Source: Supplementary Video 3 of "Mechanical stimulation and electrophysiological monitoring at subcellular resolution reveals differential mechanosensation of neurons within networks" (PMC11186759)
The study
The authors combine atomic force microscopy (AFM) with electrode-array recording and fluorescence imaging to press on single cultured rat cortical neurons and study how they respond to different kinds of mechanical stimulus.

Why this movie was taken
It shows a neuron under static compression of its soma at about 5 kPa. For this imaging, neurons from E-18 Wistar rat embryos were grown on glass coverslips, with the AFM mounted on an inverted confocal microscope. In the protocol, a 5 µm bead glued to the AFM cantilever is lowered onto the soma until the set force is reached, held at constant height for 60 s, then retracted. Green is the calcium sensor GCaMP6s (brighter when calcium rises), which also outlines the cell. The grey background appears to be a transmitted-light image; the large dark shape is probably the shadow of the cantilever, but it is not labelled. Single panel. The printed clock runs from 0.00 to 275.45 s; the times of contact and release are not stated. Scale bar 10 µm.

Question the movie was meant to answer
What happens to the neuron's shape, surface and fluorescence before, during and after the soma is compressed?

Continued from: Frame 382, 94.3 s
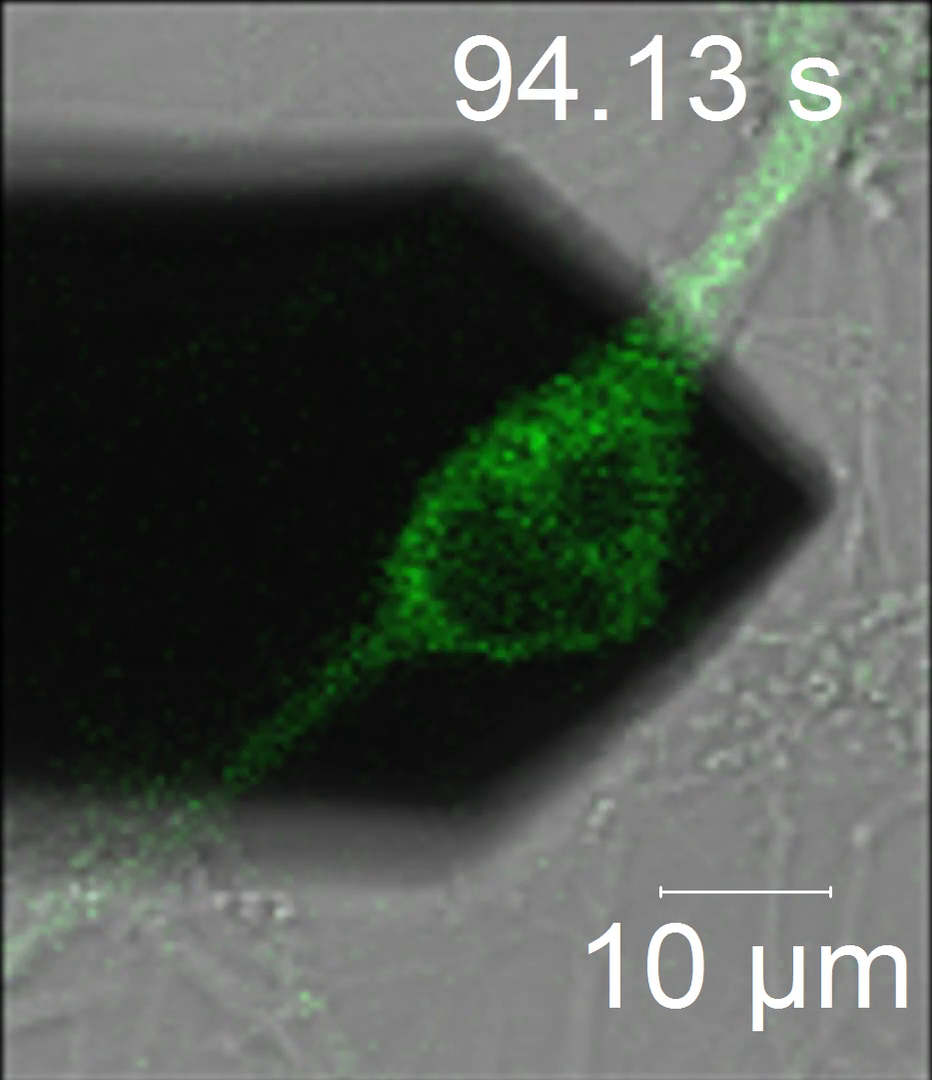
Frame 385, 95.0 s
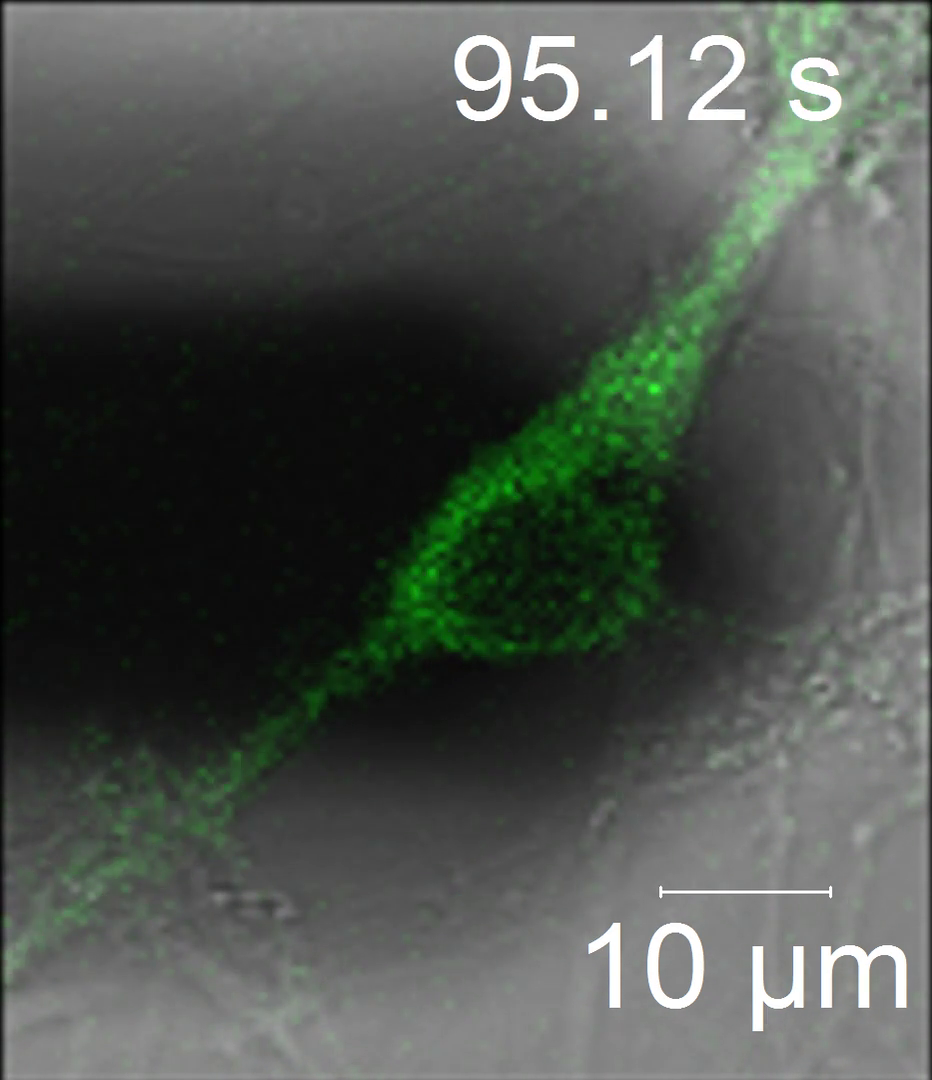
The neuron springs back as the bead leaves, and most of this recovery takes no more than about half a second. The cantilever loses its sharp tip as it rises from the focal plane, while the soma margin beside the dendrite draws in by roughly 1.5 µm and the broad shoulder becomes a tapered dendritic base. The soma's area falls from about 285 to 230 µm², which undoes about two thirds of the spread and leaves the rest for slower processes.

The nucleus is again darker and ringed by cytoplasm. Beside it, toward the dendrite, the second area has shrunk but remains as a small pit, even darker than the nucleus. A dent in the surface, with almost no cytoplasm left at this level, would look like this; a nuclear fold should be only as dark as the nucleus, and an organelle should not shrink on unloading. The pit's persistence without the bead suggests that the cell surface keeps the imprint for a while. Elastic recoil of the cortex, cytoskeleton and nucleus probably drives the fast part; in other cortical neurons the nucleus gives the soma its solid-like response (PMC4377573).

GCaMP6s shows no flare. The cytoplasm near the dendrite dims by about 15%, but the processes do not, so this probably reflects a changed cell height in the section rather than falling calcium. The membrane shows no blebs or tether, and a delayed calcium response remains possible.

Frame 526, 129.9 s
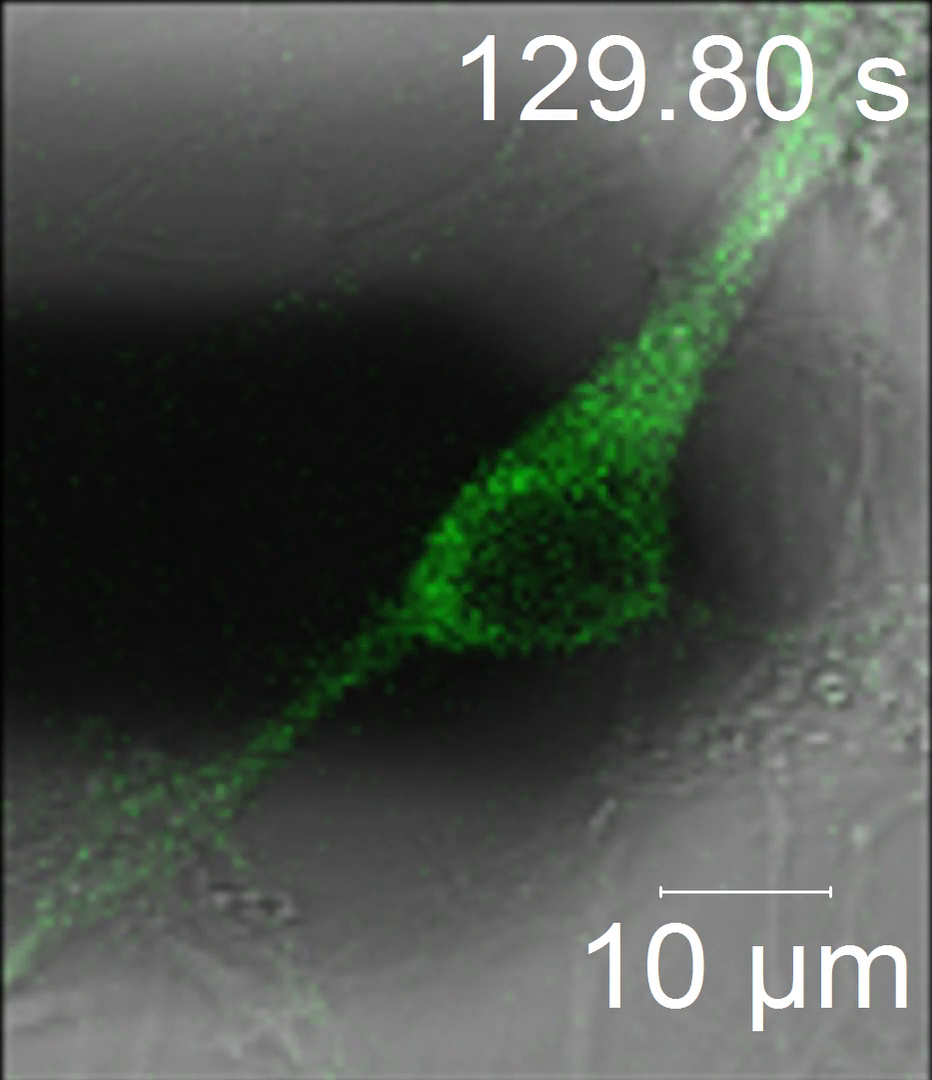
The neuron is in a second, much slower phase of recovery. The pit beside the dendrite fills gradually with GCaMP6s-containing cytoplasm: it is still clear at 101 s, about half filled by 107-113 s, and only a faint dimple by the end of this stretch. The soma's area falls from about 230 to 220 µm², still some 10% above its value before loading, and its margin toward the thinner process draws in by about 0.5 µm. A fast recoil followed by tens of seconds of residual relaxation is what a viscoelastic cell would show: the cortex and cytoskeleton spring back, while cytoplasm has to flow back under the dented surface. Active repair of the cortex could contribute to the slow part. Focal drift is a poor explanation, because nearby substrate features stay in place within about 0.2 µm and the changes run steadily in one direction.

GCaMP6s shows no flare in the soma or either process through about 35 s of release, which makes a delayed calcium response unlikely, apart from one too small or brief to detect. The membrane remains free of blebs, and the nucleus still excludes the sensor, so neither barrier shows delayed failure.

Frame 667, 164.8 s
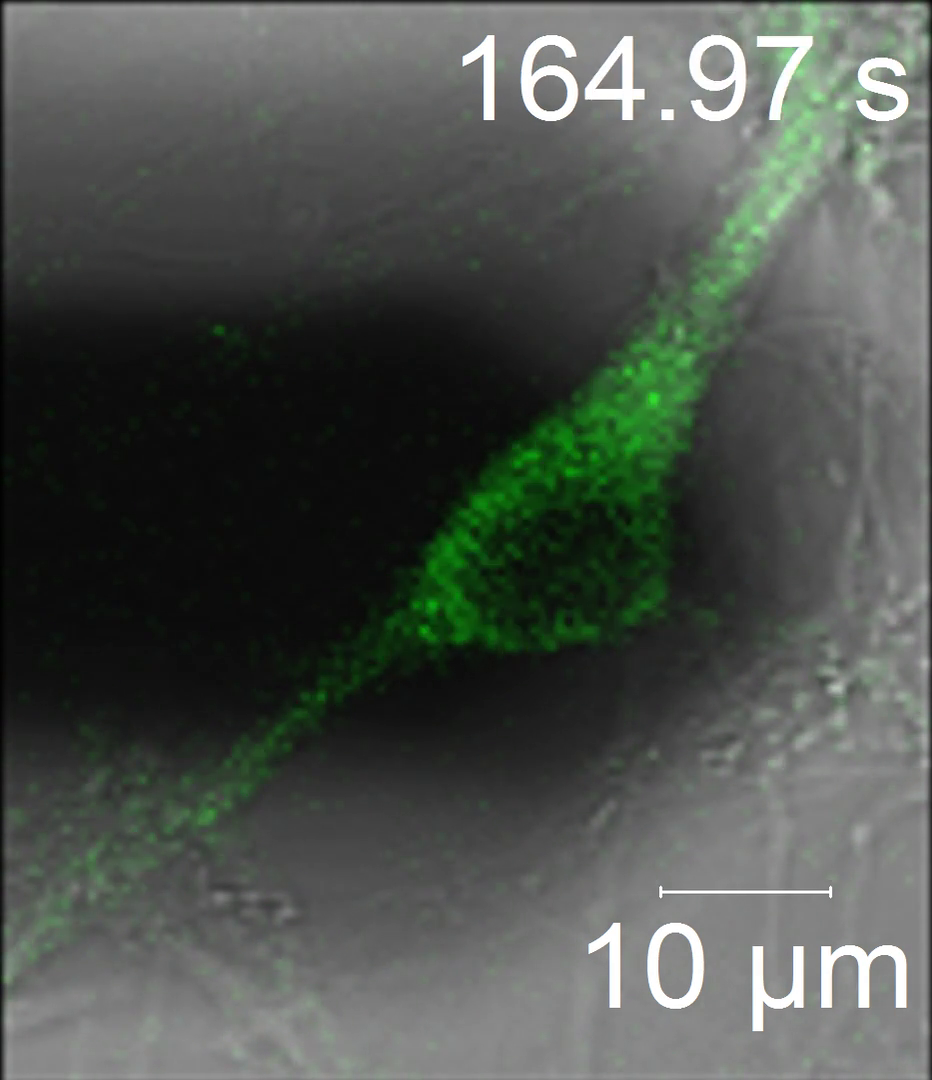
The neuron is still relaxing, but slowly: about 70 s after release, longer than the hold itself, the soma's area has eased from about 220 to 214 µm² and the last trace of the pit has nearly filled. The soma keeps its even taper into the dendrite, and the nuclear profile shrinks from about 80 to 75 µm², still larger than before loading. The steady decline, without any swelling or jump, suggests passive relaxation of the cortex, cytoskeleton and cytoplasm, though slow active remodelling of the cortex would look the same. The less crisp nuclear edge in some single scans is no more than grain.

GCaMP6s remains grainy but steady, with no sustained late rise, blebbing or abrupt loss of cytoplasmic sensor, as expected if the membrane is sealed and pumps hold calcium near baseline. One limit applies to all the calcium readings: this neuron has shown no spontaneous transient, so the movie contains no positive control that its sensor would report a modest influx. Absence of a flare makes large calcium overload unlikely, but does not prove that mechanosensitive channels stayed closed.

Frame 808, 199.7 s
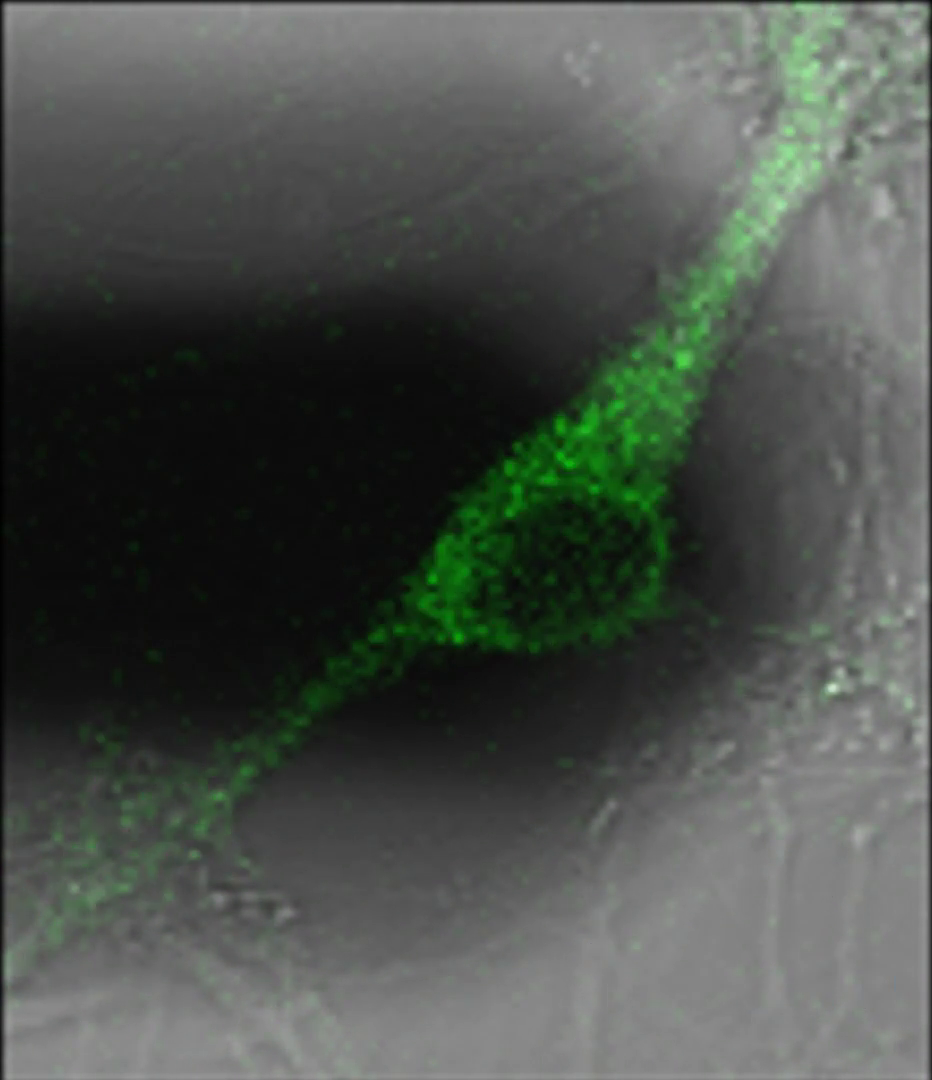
The neuron has almost finished recovering: about 105 s after release, the pit is gone, the nuclear profile has levelled off, and the soma's area changes by only about 1% over these 35 s. The soma tapers evenly into the dendrite. It has not gone fully back to its starting state, however: the soma remains about 5% larger in this section, and its end toward the thinner process still lies more than 1 µm beyond its position before loading. The cantilever shadow stays blurred and fixed, so there is no sign of a second contact. If compression had seriously damaged the cortex or microtubules, slow swelling, blebbing or beading of the processes might have appeared by now, and none has, though subtler cytoskeletal changes would be invisible here.

The nucleus forms a rounded, sensor-poor profile with a continuous cytoplasmic rim and no gradual filling, which argues against slow leakage through the nuclear envelope.

GCaMP6s shows no late calcium rise in the soma or either process, and dims by only a percent or two, as bleaching would do. That is consistent with a sealed membrane and pumps still holding calcium near baseline, but the lack of any spontaneous transient leaves modest signals untested.

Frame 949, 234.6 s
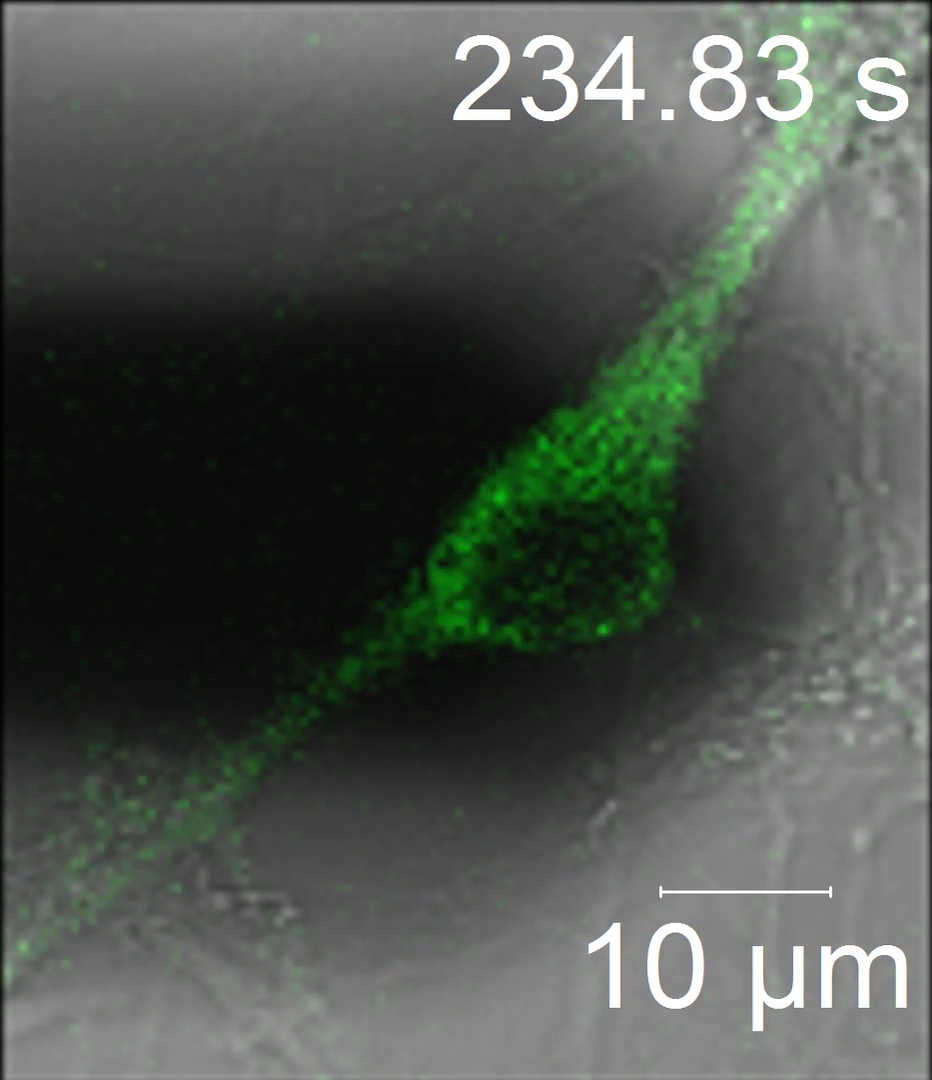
The neuron rests in a nearly recovered state about 140 s after release, more than twice the length of the hold. The soma still tapers evenly into the dendrite, the thinner process stays continuous, and neither swelling nor blebbing has appeared. Its area has crept down only slightly, to about 210 µm², and its width across the nucleus is back to the 12.5 µm it had before loading. The compression was therefore largely reversible at this resolution, with the actin-spectrin cortex and the microtubules probably still bearing normal load. What has not reversed is the soma's displacement toward the thinner process, and a nuclear profile about 15% larger than before loading.

The nucleus keeps the same size and shape as at 199.7 s. Its edge facing the dendrite looks flatter in single scans, but averages of a few seconds show no change, so this is grain rather than settling or rotation. The sensor remains excluded, so the nuclear barrier still appears to hold.

GCaMP6s shows no sustained rise. A bright speck in the dendrite at 223 s neither spreads nor persists, and similar specks occur throughout the movie, so it is probably noise rather than a calcium event. The neuron still provides no spontaneous transient to test the sensor's sensitivity.

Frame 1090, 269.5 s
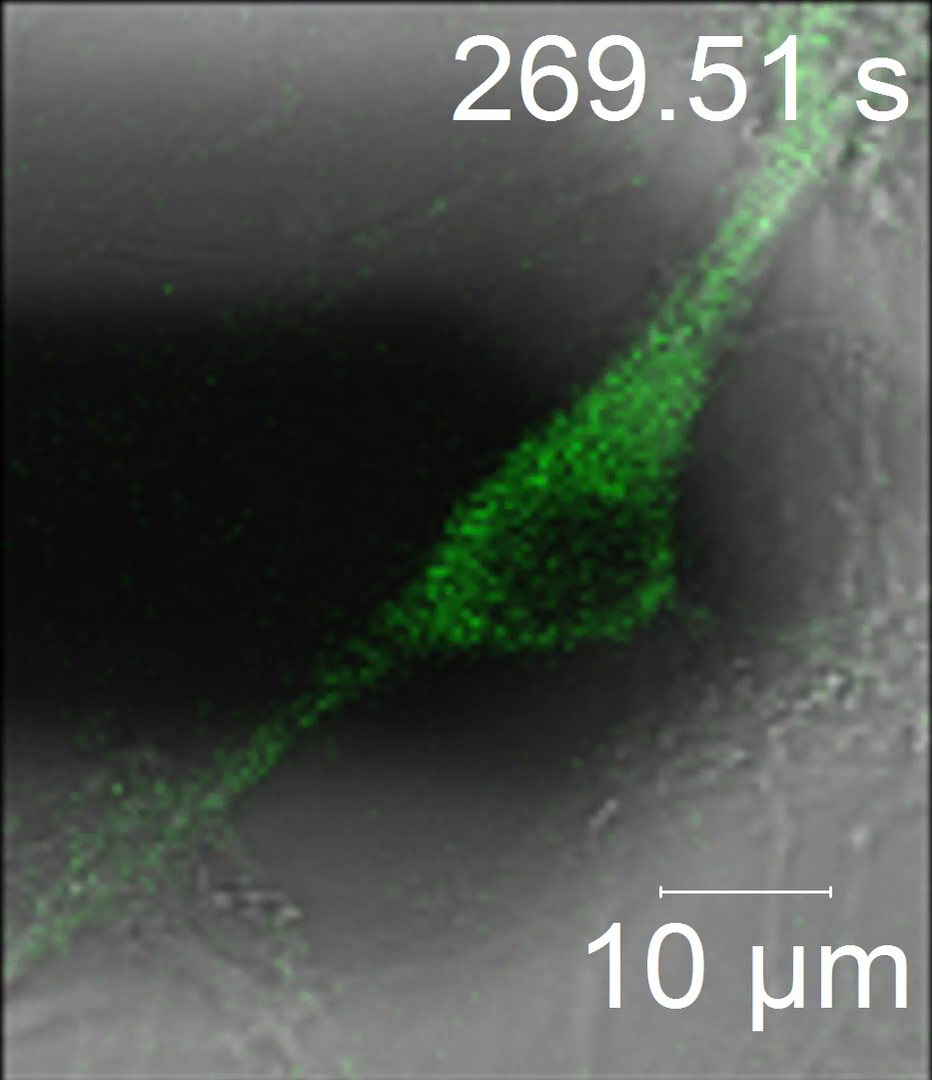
The neuron holds its nearly recovered state to almost the end of the recording, about 175 s after release. The soma keeps its even taper into the dendrite, the thinner process remains continuous, and no swelling, blebbing or beading has appeared. The soma's area, about 209 µm², and the size of the nucleus are now practically constant; the rounder, smaller or less crisp nuclear outlines seen in single scans disappear on averaging, so the nucleus is not remodelling visibly.

GCaMP6s shows no rise in the soma or processes and stays largely out of the nucleus, so both membranes probably remain sealed while pumps keep calcium low. The processes have dimmed by about 5-6% since release, gradually and without a step, which fits bleaching. Overall, the neuron behaved as a viscoelastic body: about two thirds of the spread recoiled at once, the rest relaxed over roughly a minute, and a small displacement toward the thinner process remains. It tolerated about 60 s of compression without visible damage. Small or brief calcium signals, and lasting cytoskeletal changes below this resolution, remain untested.

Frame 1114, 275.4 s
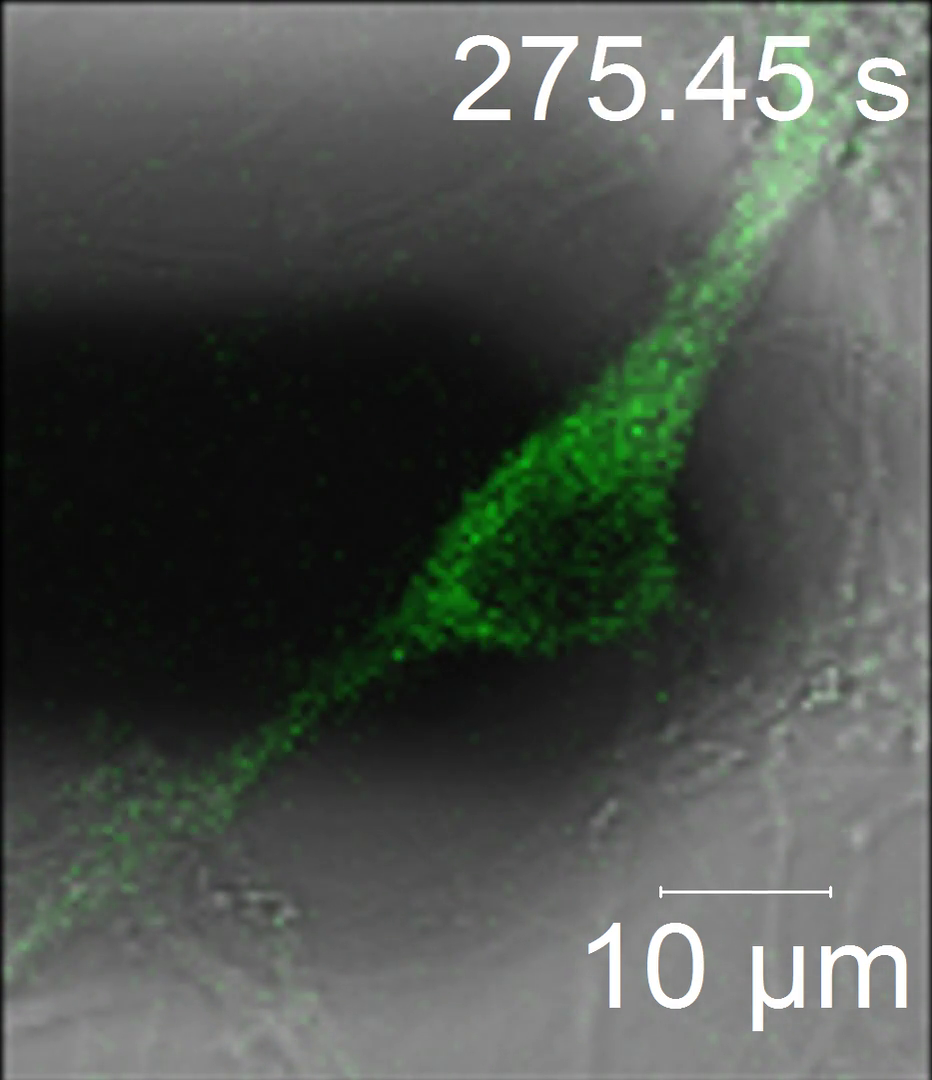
The neuron does not visibly change over these last 6 s and ends the recording in its nearly recovered resting state, about 181 s after release. The soma still tapers evenly into the dendrite, both processes remain continuous, and no late bleb or swelling appears. The nucleus keeps its size; its outline varies from scan to scan only as the grain would make it.

GCaMP6s stays steady in the cytoplasm and largely out of the nucleus, so the movie closes without a visible calcium flare before, during or after compression. The soma spread under load and held; on release it recoiled most of the way within a frame or two, and then settled over one to two minutes, consistent with an elastic cortex, cytoskeleton and nucleus damped by viscous cytoplasm. It ends about 4% larger in this section than before loading, and more than 1 µm nearer the thinner process. These are readings of shape in one optical section: without the force trace, stress relaxation during the hold is unknown.

